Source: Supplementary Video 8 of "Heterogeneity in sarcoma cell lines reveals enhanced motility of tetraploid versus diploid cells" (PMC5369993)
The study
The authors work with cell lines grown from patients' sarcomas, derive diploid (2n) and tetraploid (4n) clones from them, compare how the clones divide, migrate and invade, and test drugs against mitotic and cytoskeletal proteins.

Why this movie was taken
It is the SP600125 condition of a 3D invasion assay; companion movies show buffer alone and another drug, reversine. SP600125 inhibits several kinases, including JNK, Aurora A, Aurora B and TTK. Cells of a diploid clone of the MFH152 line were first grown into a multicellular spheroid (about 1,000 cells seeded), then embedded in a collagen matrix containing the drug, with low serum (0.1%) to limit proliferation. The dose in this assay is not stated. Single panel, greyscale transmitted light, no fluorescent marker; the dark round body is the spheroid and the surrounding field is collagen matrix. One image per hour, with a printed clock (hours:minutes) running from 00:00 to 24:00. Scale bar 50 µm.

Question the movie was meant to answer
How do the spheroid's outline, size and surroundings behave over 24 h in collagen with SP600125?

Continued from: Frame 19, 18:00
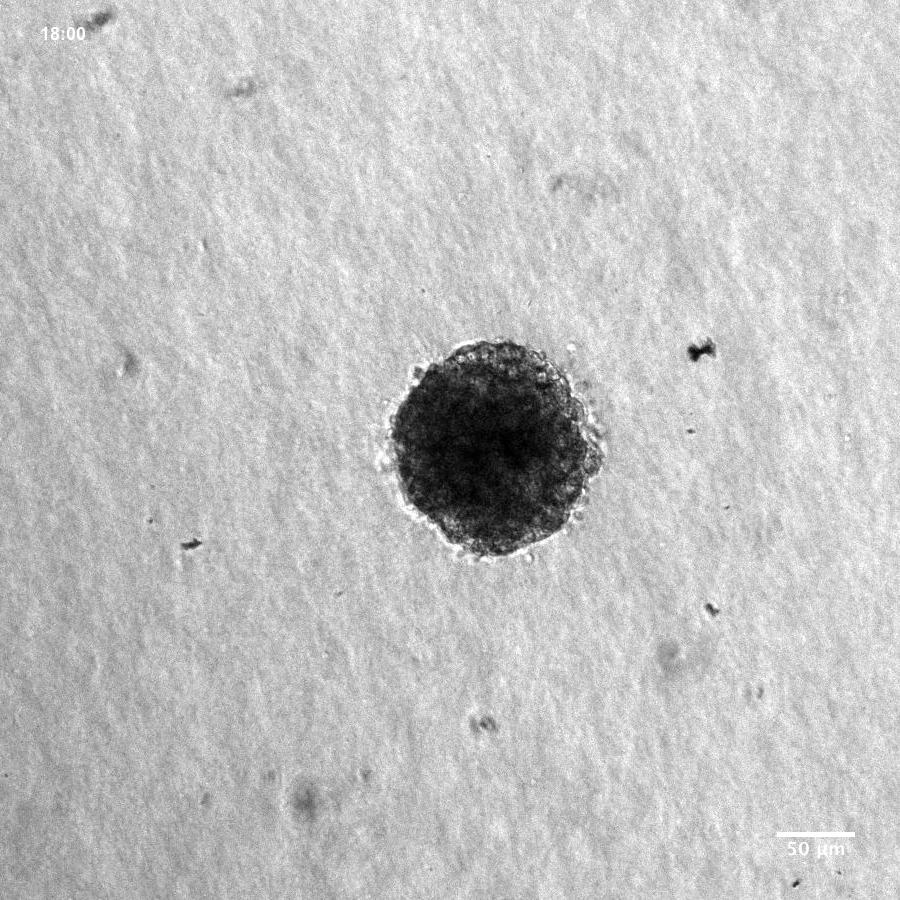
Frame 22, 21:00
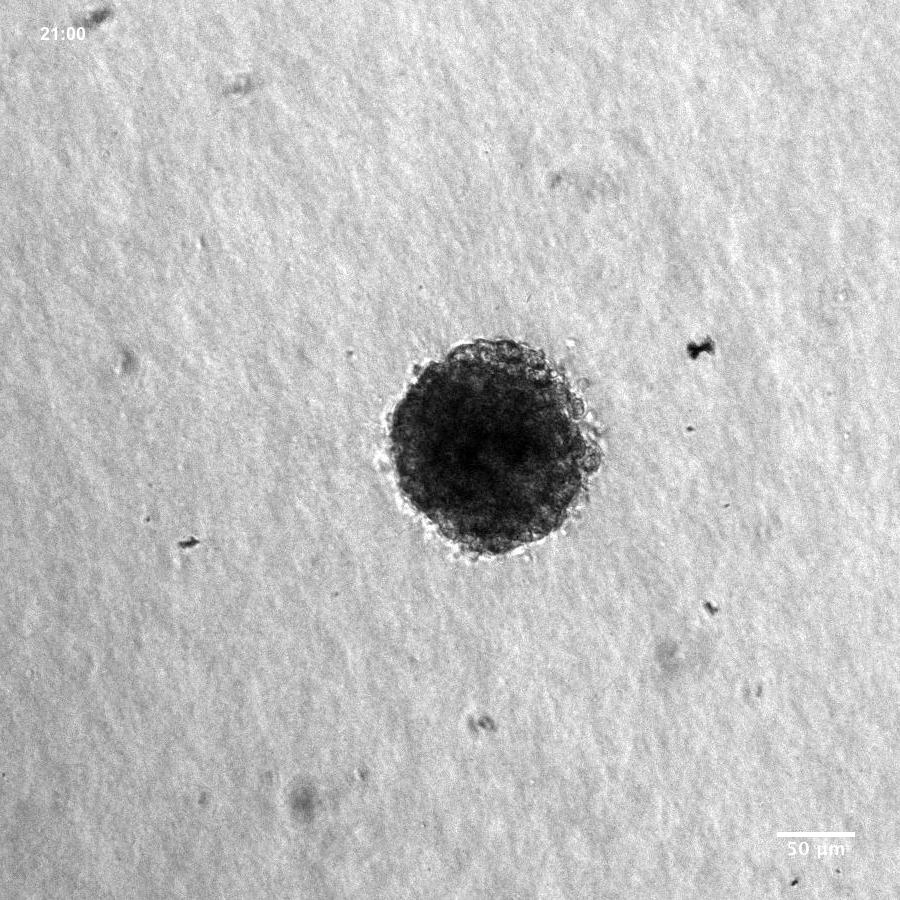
The spheroid is still slowly releasing its matrix while individual surface cells keep rounding. After subtracting a small drift shared with the spheroid, the gel on all sides has moved outward by about 0.7 µm. The amount is small, but its direction is the same all round, so relaxation is slowing rather than finished and traction has not recovered. A gradual fall in cell tension or delayed relaxation of rearranged fibres would both look like this.

On the former-cap side, two rounded profiles about 8–12 µm across now stand out with sharper borders. Both occupy the sites where rounded profiles were already present at 15:00, which favours whole, loosely attached cells over dynamic blebs, since blebs usually last only minutes. The top also shows a looser, paler layer with clearer cell outlines. Surface cells are probably losing flattened contacts with their neighbours, through weakened adhesion or early injury, though a small focus shift could sharpen the borders.

The bead at the lower margin and the dark shoulder body have both kept their places, so they too are lasting structures, perhaps shed cells or fragments held in the collagen. Diameter is essentially unchanged and no cell has entered the gel, so the core remains cohesive.

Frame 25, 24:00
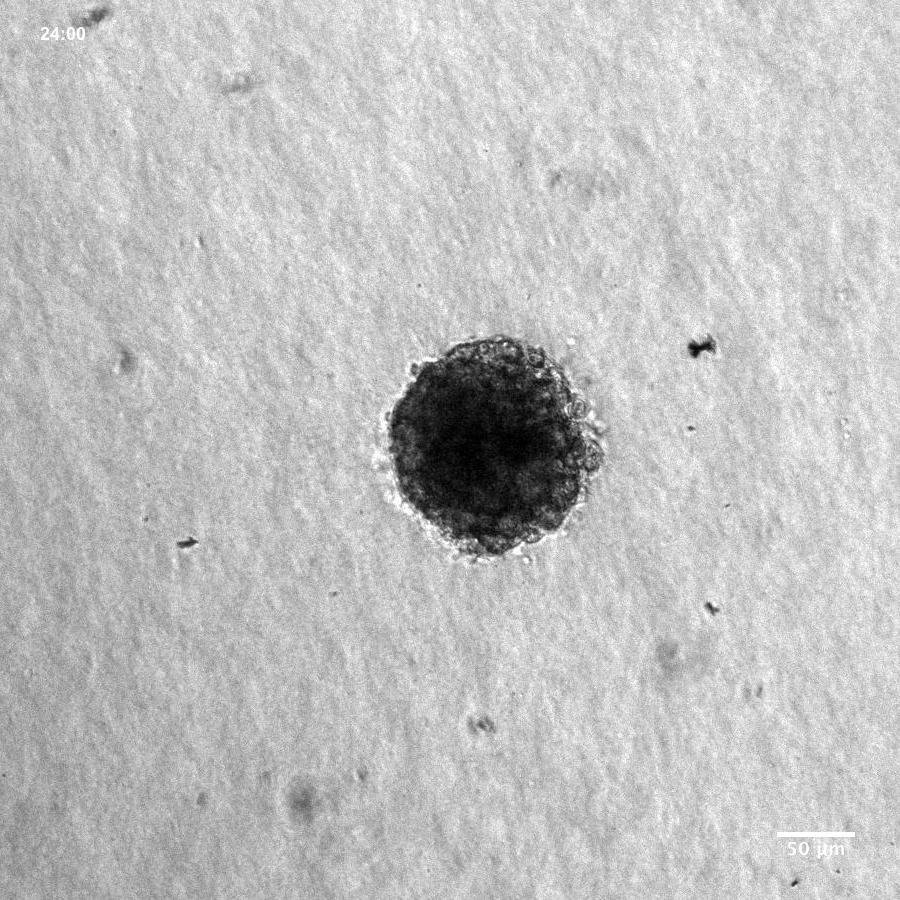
The spheroid ends the day cohesive and non-invasive, with individual surface cells still rounding. On the former-cap side, the lower rounded profile has kept its place since about 10:00, which favours a whole, loosely attached cell. Its neighbour, at the same site since 13:00–15:00, blurred at 22:00 and then stood out by 23:00 as a translucent sphere with an inner ring, perhaps a nucleus or vacuole. Another round profile has become distinct on the adjoining shoulder by 24:00, and the lower margin is more lobed. Reduced adhesion or early injury remain possible causes.

The gel has moved outward by a further 0.7 µm or so on all sides, so relaxation is still under way and about 60% of the early inward displacement has now been undone.

Over 24 h, the cells apparently pulled the collagen until 04:00–05:00, then progressively lost traction without sending out an invading strand. The mass shrank by about 7% in diameter between 04:00 and 15:00 and regained about 2% as its surface loosened. In the companion buffer movie, cells of the same clone were leaving the spheroid by 09:00 and filled the nearby gel by 24:00. The contrast supports a block of sustained invasion by SP600125, but neither a responsible kinase nor cell death can be identified here.

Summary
The MFH152 spheroid is a cohesive cell mass that can invade only if rim cells grip collagen, protrude, pull and then detach from neighbours. From 00:00 to 03:00, embedded specks converged on it by roughly 9–15 µm, equally from all sides, and spikes appeared around its formerly smooth rim. Integrin adhesion and actomyosin probably generated this pull. The pull peaked at 04:00–05:00, while protrusions gathered at a few corners, and by 06:00 the gel had begun to move back. By 09:00 most spikes had withdrawn, suggesting lower traction or weakened adhesions. Recoil then continued at a slow, nearly even pace to 24:00, by when specks had recovered about 50–70% of their inward displacement. The mass tightened from 04:00 to 15:00 and its core darkened. From about 10:00, a few surface cells rounded and stayed in place, and by 18:00 the rim was granular and beaded, consistent with loosened contacts, blebbing or early injury. SP600125 could have caused this through JNK, Aurora kinases, TTK or other targets; in other cells it even raises Src phosphorylation independently of JNK (PMC4200863). Cohesion outlasted matrix engagement, and no cell visibly entered the collagen.

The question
The outline went from smooth at 00:00, to spiky at 03:00, to ragged at 09:00, then to granular with rounded surface profiles at 18:00 and 24:00. Diameter peaked near 144 µm at 04:00, fell about 7% to 133 µm by 15:00, and ended near 136 µm. The surroundings moved inward until 04:00–05:00 and partly back from 06:00 to 24:00, with no invasive strand or emigrating cell. Early engagement therefore did not mature into invasion. In the companion buffer movie, cells of the same clone were leaving by 09:00 and had spread widely by 24:00, and the gel kept converging throughout. In the reversine movie, the gel did not measurably move and no cells invaded. SP600125 therefore appears to stop invasion after engagement has begun, whereas the reversine spheroid shows no such pull. Each condition is a single spheroid, the dose is unknown, and one focal plane could miss cells leaving above or below.

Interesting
First, the drugged spheroid initially pulled harder than the untreated one: about 9–10 µm of gel convergence by 03:00, against about 2 µm in buffer, before its grip failed. The difference is clear but could reflect the time since embedding, a softer gel or this spheroid alone rather than the drug. Replicate spheroids imaged from gelation, with and without SP600125, would test it. Collagen 300–400 µm away moved almost as far as collagen nearby; simulations of strongly contracting spheroids in strain-stiffening collagen show similarly slow decay with distance (PMC7192581). The still gel beside the reversine spheroid argues against settling as a general explanation.

Second, collagen recovered only part of its displacement and was still recoiling at 24:00. Collagen held under cell traction keeps residual strain after actin is disrupted (PMC5635002), so rearranged fibres could explain the remainder, but cells may also retain tension. Lysing the spheroid at 24:00 while tracking beads would separate these.

Third, rim cells lost spikes before rounding became prominent, so adhesion or contractility may fail before cell injury. The order is moderately certain, the mechanism speculative. Imaging F-actin, paxillin and phospho-myosin with a caspase reporter, with drug washout at 09:00, would test it.

Fourth, the core's brightness relative to the gel fell about threefold between 03:00 and 24:00, much more than the small dimming of the background. The non-invading reversine spheroid darkened with a similar time course without shrinking or pulling, so traction and shrinkage cannot be the whole explanation. Denser cell contents, dying cells or failure to disperse remain possible. Viability staining and cleared-spheroid nuclear counts could distinguish these.

